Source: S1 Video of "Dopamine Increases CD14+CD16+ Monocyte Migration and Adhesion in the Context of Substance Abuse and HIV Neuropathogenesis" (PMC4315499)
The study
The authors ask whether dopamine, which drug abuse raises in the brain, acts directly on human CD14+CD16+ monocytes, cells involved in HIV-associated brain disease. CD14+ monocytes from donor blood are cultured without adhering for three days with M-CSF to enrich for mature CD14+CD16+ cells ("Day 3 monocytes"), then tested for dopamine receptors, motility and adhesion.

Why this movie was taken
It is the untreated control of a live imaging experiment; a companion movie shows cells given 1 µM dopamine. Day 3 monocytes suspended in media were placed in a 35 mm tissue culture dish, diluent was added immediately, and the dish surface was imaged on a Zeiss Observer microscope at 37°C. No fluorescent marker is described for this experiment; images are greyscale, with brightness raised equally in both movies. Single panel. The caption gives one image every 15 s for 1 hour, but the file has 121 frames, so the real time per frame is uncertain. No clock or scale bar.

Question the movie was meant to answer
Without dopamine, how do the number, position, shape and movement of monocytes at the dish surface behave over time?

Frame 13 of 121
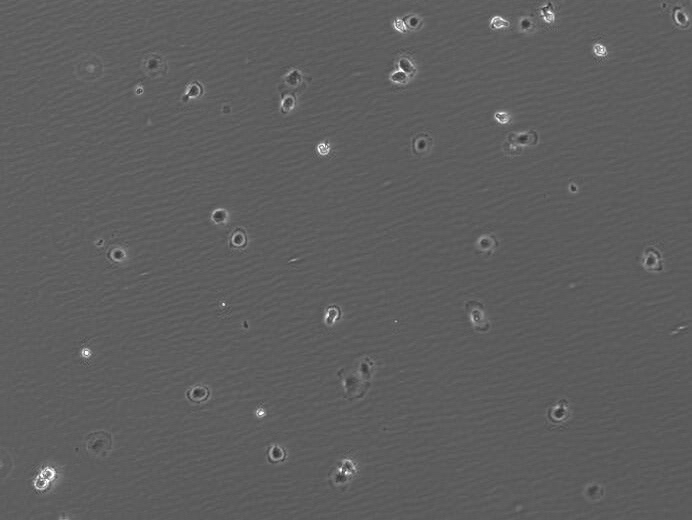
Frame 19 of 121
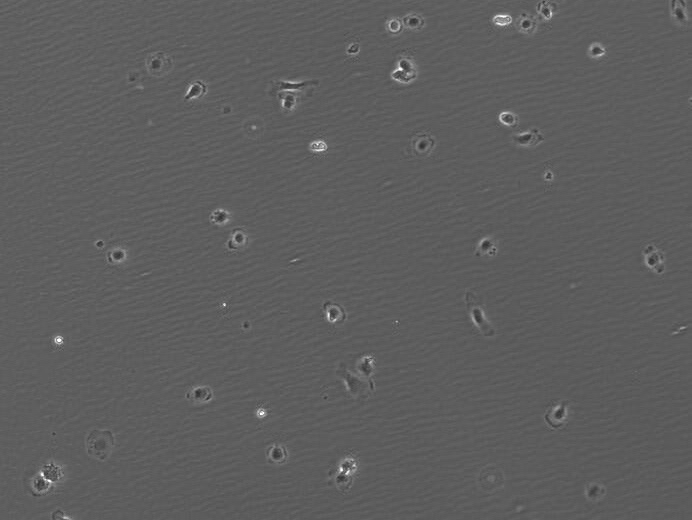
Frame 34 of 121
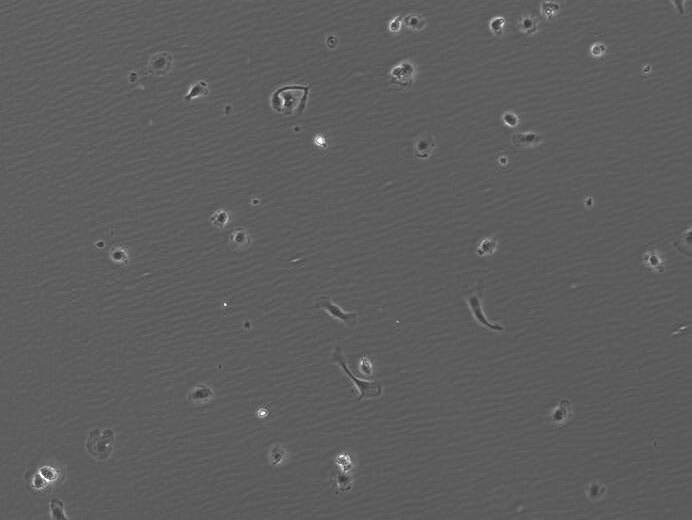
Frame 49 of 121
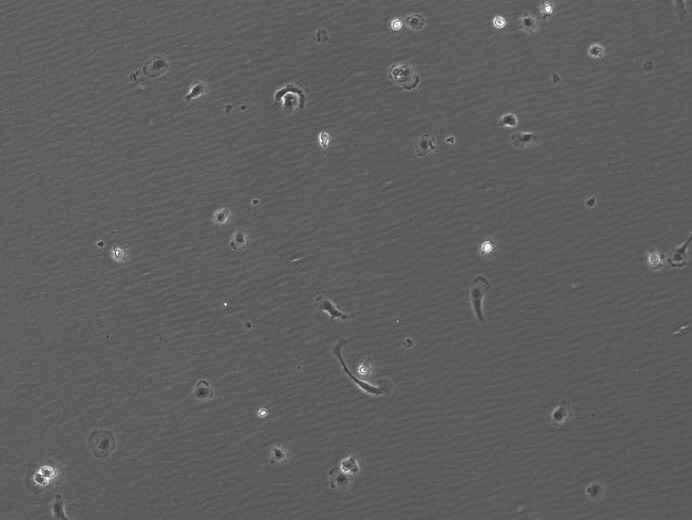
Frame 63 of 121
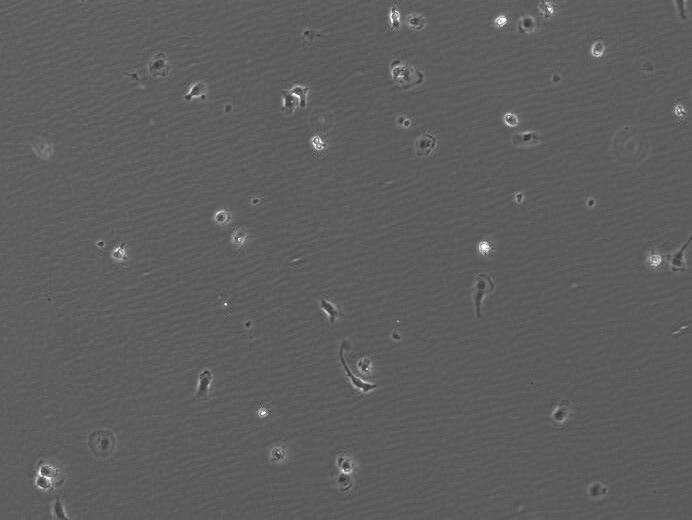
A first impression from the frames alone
In two separate pairs, one monocyte bends into an arc around a compact partner. Seen: the angular cell widens to a bar by frame 18, sends arms down both sides of its neighbour by 25-31 and forms an arch around it by 38-49. Below centre, the larger cell stretches into a bow whose concave side faces its small, often bright partner at 42-63. The upper-middle touching pair also shows a dark crescent along one side from about 38. The notes treat these as separate shape changes. Inference: they may share a cause, such as spreading guided by the partner's surface, incomplete phagocytic or efferocytic embrace, or asymmetric cell-cell adhesion. Simple obstruction of spreading by the neighbour could give the same geometry, and there are only two clear cases.

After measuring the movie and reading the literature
Two monocytes bend into arcs around neighbours
In the untreated dish two stretched monocytes each curved for several minutes around a neighbouring monocyte without swallowing it, but this is two events in one movie, it was not seen in the companion movie, and why it happens was not tested.

What cannot be settled comes first: nothing in these movies reports tension, adhesion, actin or cell death, and only two events were seen, so the cause is untested and no shared mechanism is shown.

The shapes are real. In pair A the upper monocyte goes from spread cell to bar to two arms to a smooth horseshoe (frames 13-49), then collapses to one side by frames 55-63. Dark-edge coverage around the neighbour climbs from 40 to about 250 degrees; this is an upper bound, because the neighbour's own edge may add to it. Cells with no near neighbour have a 99th percentile of 111 degrees in this movie and 125 in the dopamine movie. In pair B a full trace gives a strand about 80 px long that subtends 171-206 degrees around its partner at frames 50-60, with the hollow pointing at the partner within 4-14 degrees. It is less close-fitting: at frames 50-58 the centre of the bow lies 19-25 px from the partner. The third pair's crescent is a moving lamella edge.

How unusual is this? An arc this deep, lasting at least three samples, occurred in pairs A and B and in 0 of 12 other elongated-cell sites in two movies. Coverage of 200 degrees was sustained only at the pair A site: in 0 of 84 close tracks in the dopamine movie, and not in pair B. This went against my first reading, that solitary cells bend just as much. They do bend, but less or more briefly: one dopamine-movie cell reached 0.31 with its hollow turned away from its nearest cell. One solitary C-shape is clear by eye, but my tracer failed on it.

The account I favour, at about even odds, is inferred: a spreading monocyte splits into two competing fronts, the strand between them shortens, and a neighbour blocks fronts on its side and stops the strand. Guided spreading or adhesion is the main rival. In pair A contact persists to the last frame, which does not look like repulsion; in pair B the cell grows a front on its far side and leaves. Engulfment is less likely, as neither partner is taken up.

The paper reports counts, settling rate, area and adhesion, and does not mention pairs. Concave arcs between adhesions, hemocyte contact repulsion and competing macrophage arms are known. What is left is two monocyte arcs around neighbours in one movie: a modest lead that needs two-colour membrane imaging.

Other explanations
1. Spreading guided by the partner's edge, or asymmetric cell-cell adhesion. For: two-sided arms in A, hollow within 4-14 deg of the partner in B, long contact in A. Against: B is not concentric at f50-58, and a bright gap, partly phase halo, separates strand and partner; one S2 thin cell curves away from a small cell touching it (f102-112, by eye). About 25% for A, 20% for B.
2. Incomplete phagocytosis or efferocytosis. For: A closes from about 17 to 12 px. Against: no uptake in either pair; A's neighbour later elongates, B's partner keeps changing shape. The S1 movie has no death marker. About 12% for A, 5% for B.
3. Coincidence of two bent cells with neighbours. For: 2 events, post hoc; concave directions at other sites with a neighbour within about 30 px are mixed (S2: 20, 46, 150 deg). Against: depth and duration exceed the other sites. About 10% for A, 22% for B.
4. Image artefact: under 3%.

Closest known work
Nearest: PMC8391736 (opened in passages). U2OS cells form invaginated circular arcs between adhesion sites by tension and elasticity, with arcs above a central angle of pi on homogeneous substrates and in gels. Same: a concave strand between anchored ends. Differs: tumour line, no partner cell.
PMC4398973 (opened in passages): colliding fly hemocytes couple lamellae, build tension and repel. Same: macrophage-like cells, contact response. Differs: in vivo, no horseshoe; pair A does not separate.
PMC12757058 (opened in passages): macrophages and HUVECs with competing arms on hexagonal networks. Same: competing protrusions. Differs: patterned floor, no partner.
PMC3022777 and PMC12716991 (abstracts only) bear on the phagocytic rival.
Left as new: a human monocyte making a transient arc round another monocyte; not found in ten title-and-abstract searches' reach, which is a limited search.

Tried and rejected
My earlier conclusion that solitary cells bend as strongly as pair B is withdrawn: it used partial traces, and the full trace gives 0.31-0.35. My earlier statement that pair A lets go is withdrawn: the horseshoe opens but contact lasts to f121. The earlier isolated-cell maximum of 200 deg in S1 included the pair A site; without it the maximum is 145. The tracer misses the horseshoe after about f41 near halo, misses the S2 C-shape, and gives one branch-type outlier (0.91, S2). Close-track and site counts (18/44 sites; 44/84 tracks) come from energy peaks, may split one cell and include debris, and are rough denominators. No statistical test of facing was made. First crops were misplaced. No scale bar, so no micrometres.

